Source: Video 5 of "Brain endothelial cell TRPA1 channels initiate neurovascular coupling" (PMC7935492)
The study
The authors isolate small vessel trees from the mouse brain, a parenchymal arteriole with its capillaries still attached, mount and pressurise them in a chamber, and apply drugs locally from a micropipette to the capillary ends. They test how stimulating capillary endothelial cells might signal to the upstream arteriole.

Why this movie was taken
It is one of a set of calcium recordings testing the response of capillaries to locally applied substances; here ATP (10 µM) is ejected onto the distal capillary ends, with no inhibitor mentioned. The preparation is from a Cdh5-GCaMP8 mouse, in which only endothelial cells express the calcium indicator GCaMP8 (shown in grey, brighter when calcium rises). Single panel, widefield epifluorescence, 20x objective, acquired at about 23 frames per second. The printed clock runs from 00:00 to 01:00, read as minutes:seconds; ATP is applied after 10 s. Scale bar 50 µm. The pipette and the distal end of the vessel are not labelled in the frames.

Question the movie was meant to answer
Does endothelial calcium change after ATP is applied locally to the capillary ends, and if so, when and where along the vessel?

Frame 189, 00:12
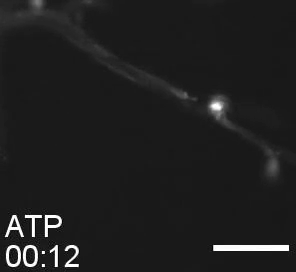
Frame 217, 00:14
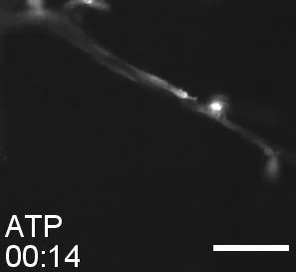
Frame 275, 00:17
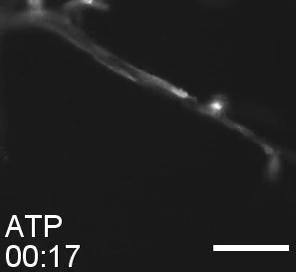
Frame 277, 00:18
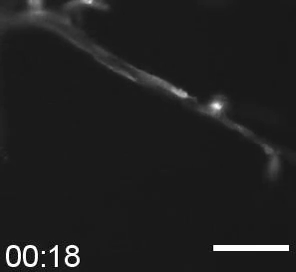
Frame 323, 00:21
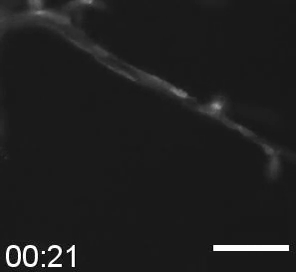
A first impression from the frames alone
Middle capillary stays silent for several seconds between two early responders, then peaks after the ejection label disappears. Seen: both flanks of this stretch are raised by 00:12–00:14, but the middle rises only from about 00:16, reaches roughly twice rest, and peaks near 00:19. A single diffusing front moving along the vessel would not skip it. Inference: low receptor density, pericyte cover or local ATP breakdown could shield it. The late rise may then be relayed from its neighbours by released ATP and P2X receptors or through gap junctions. It is unexpected because the capillary is the intended target.

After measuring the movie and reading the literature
One capillary stretch answers ATP seconds late
When ATP is puffed onto a brain capillary, one stretch about the size of a single lining cell stays silent for about six seconds while the vessel on both sides lights up, then switches on quickly around the end of the puff.

What could not be tested comes first. ATP was not traced, cell borders and pericytes were not labelled, and no blocker was applied to this event. The cause of the delay is inference.

The observation holds. Between the bright bulb and the distal junction, a 10 um core stays at rest (F/F0 0.96-1.06) until about 16 s, while the proximal flank peaks at 13 s and the distal flank at 15 s. It then reaches 2.1-2.8 times rest at 19-20 s. An automatic search of 146 um of this vessel returned this block and no other. The late block spans 13-17 um, within the range of a single capillary endothelial cell. It is not saturated. The core's edge and a fixed box were not fully silent.

Two points change the first reading. The late rise falls at the end of ejection: the vessel is pushed from 10.0 s and snaps back at 16.75-17.1 s, matching the stated 7 s pulse, whereas the printed label lingers to 18 s. The snap does not make the signal, because the next distal stretch moves too but steps by no more than 0.16, against 0.45-1.24 in the block. Also, Fig. 5E draws the pipette tip about 32 um away in projection, no farther than the early bulb, so distance alone does not explain the delay. Uneven flow might; dye in video 1 spreads unevenly.

The relay idea is weak. The rise does not converge from the flanks but appears almost together and extends back under the proximal neighbour. Shielding is untested.

Repeats are mixed. Late blocks by half-rise occur in all 3 other responding movies, but clearly with ATP only in video 7 (half-rise 20-21 s, F/F0 about 1.35). In video 9, the same vessel, that site is not detected as late, which counts against a fixed slow cell. Video 3 also has late blocks, under AITC. Video 6 (PPADS) shows no response, but its vessel hardly moves.

I favour variable delay between endothelial cells (about 60%) over jet geometry (about 25%). Delayed individual cells are established in arteries (PMC4836367). The source paper measures upstream from the bulb, stops its panels before this rise, and pools kinetics elsewhere. What is left is a single event that qualifies the drawn cell-by-cell relay. A tracer in the pipette, repeated puffs and labelled borders would decide it.

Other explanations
(1) Jet geometry: the stretch lies outside the ATP stream until flow changes as ejection ends (about 25%). For: 50% crossing within about 0.6 s of the start of the snap-back; Evans Blue spreads unevenly over seconds in video 1. Against: 10% crossing (16.6-16.9 s) is before or with the snap (16.75 s); sharp ends; active neighbours within about 10-20 um; the video 7 block rises 3-4 s after the nominal pulse end. Needs tracer in the pipette: not available.
(2) Relay from neighbours by gap junction or ATP, as sole cause (about 10%). For: flanks active 4-5 s first; PMC4836367 reports about 8 s transfer from one stimulated cell. Against: the rise does not converge from the flanks; at the paper's roughly 38 um/s, 20 um takes 0.5 s.
(3) Mechanical off-response (about 4%). Against: 113-142 px snaps back too with a step no larger than 0.16. Video 6 cannot test it: its vessel moves 0.1 px or less at the times sampled, against up to 0.95 px.
(4) Focus, motion or compression artefact (about 1%). A compression refresh near 16.2 s makes onset uncertain by some tenths of a second but cannot make a rise that decays over 8 s.
Pericyte cover, low receptor density and ATP breakdown: untested.

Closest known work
Nearest: PMC4836367 (opened). Intact pressurised arteries given acetylcholine: calcium onset differs significantly between endothelial cells, linked to receptor expression; IP3 release in one cell gave a small neighbour rise after about 8 s. Same: individually delayed cells, slow transfer. Left as new: a late block in a brain-capillary chain given ATP, between two active neighbours, around the end of ejection; 1 event.
PMC12621180 (opened): agonist-specific endothelial communities in arteries and veins; not capillaries, not chain latency.
PMC5640625 (opened): astrocyte waves by gap junction then ATP; relevant to the relay only.
PMC7935492 (source, opened): same movie, orderly upstream propagation.
PMC3531288, PMC11186745 (search openings only): endothelial chain waves; pannexin/purinergic capillary signalling.

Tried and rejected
- 'Same patch late in videos 7 and 9': narrowed. The automatic search finds it in video 7 only.
- 'Absent in video 3': withdrawn. The bulb spot there is a moving branch, but the search finds other late blocks, 1 by half-rise and 2 small by peak.
- General response to jet offset: not a rule; the video 7 block rises at 20-21 s. Small bumps near 17 s elsewhere in the main movie (up to about 0.2 F/F0 at 130-136 px between 16 and 17 s; a second peak at 16.9 s upstream) go partly against saying that only this stretch changed.
- Convergence from both flanks: not found.
- Video 6 as mechanical control: unusable. Video 7 also moves little early yet responds, so this does not show that the jet missed.
- First fixed-width kymograph mixed flank light and motion; replaced by full-width integration.

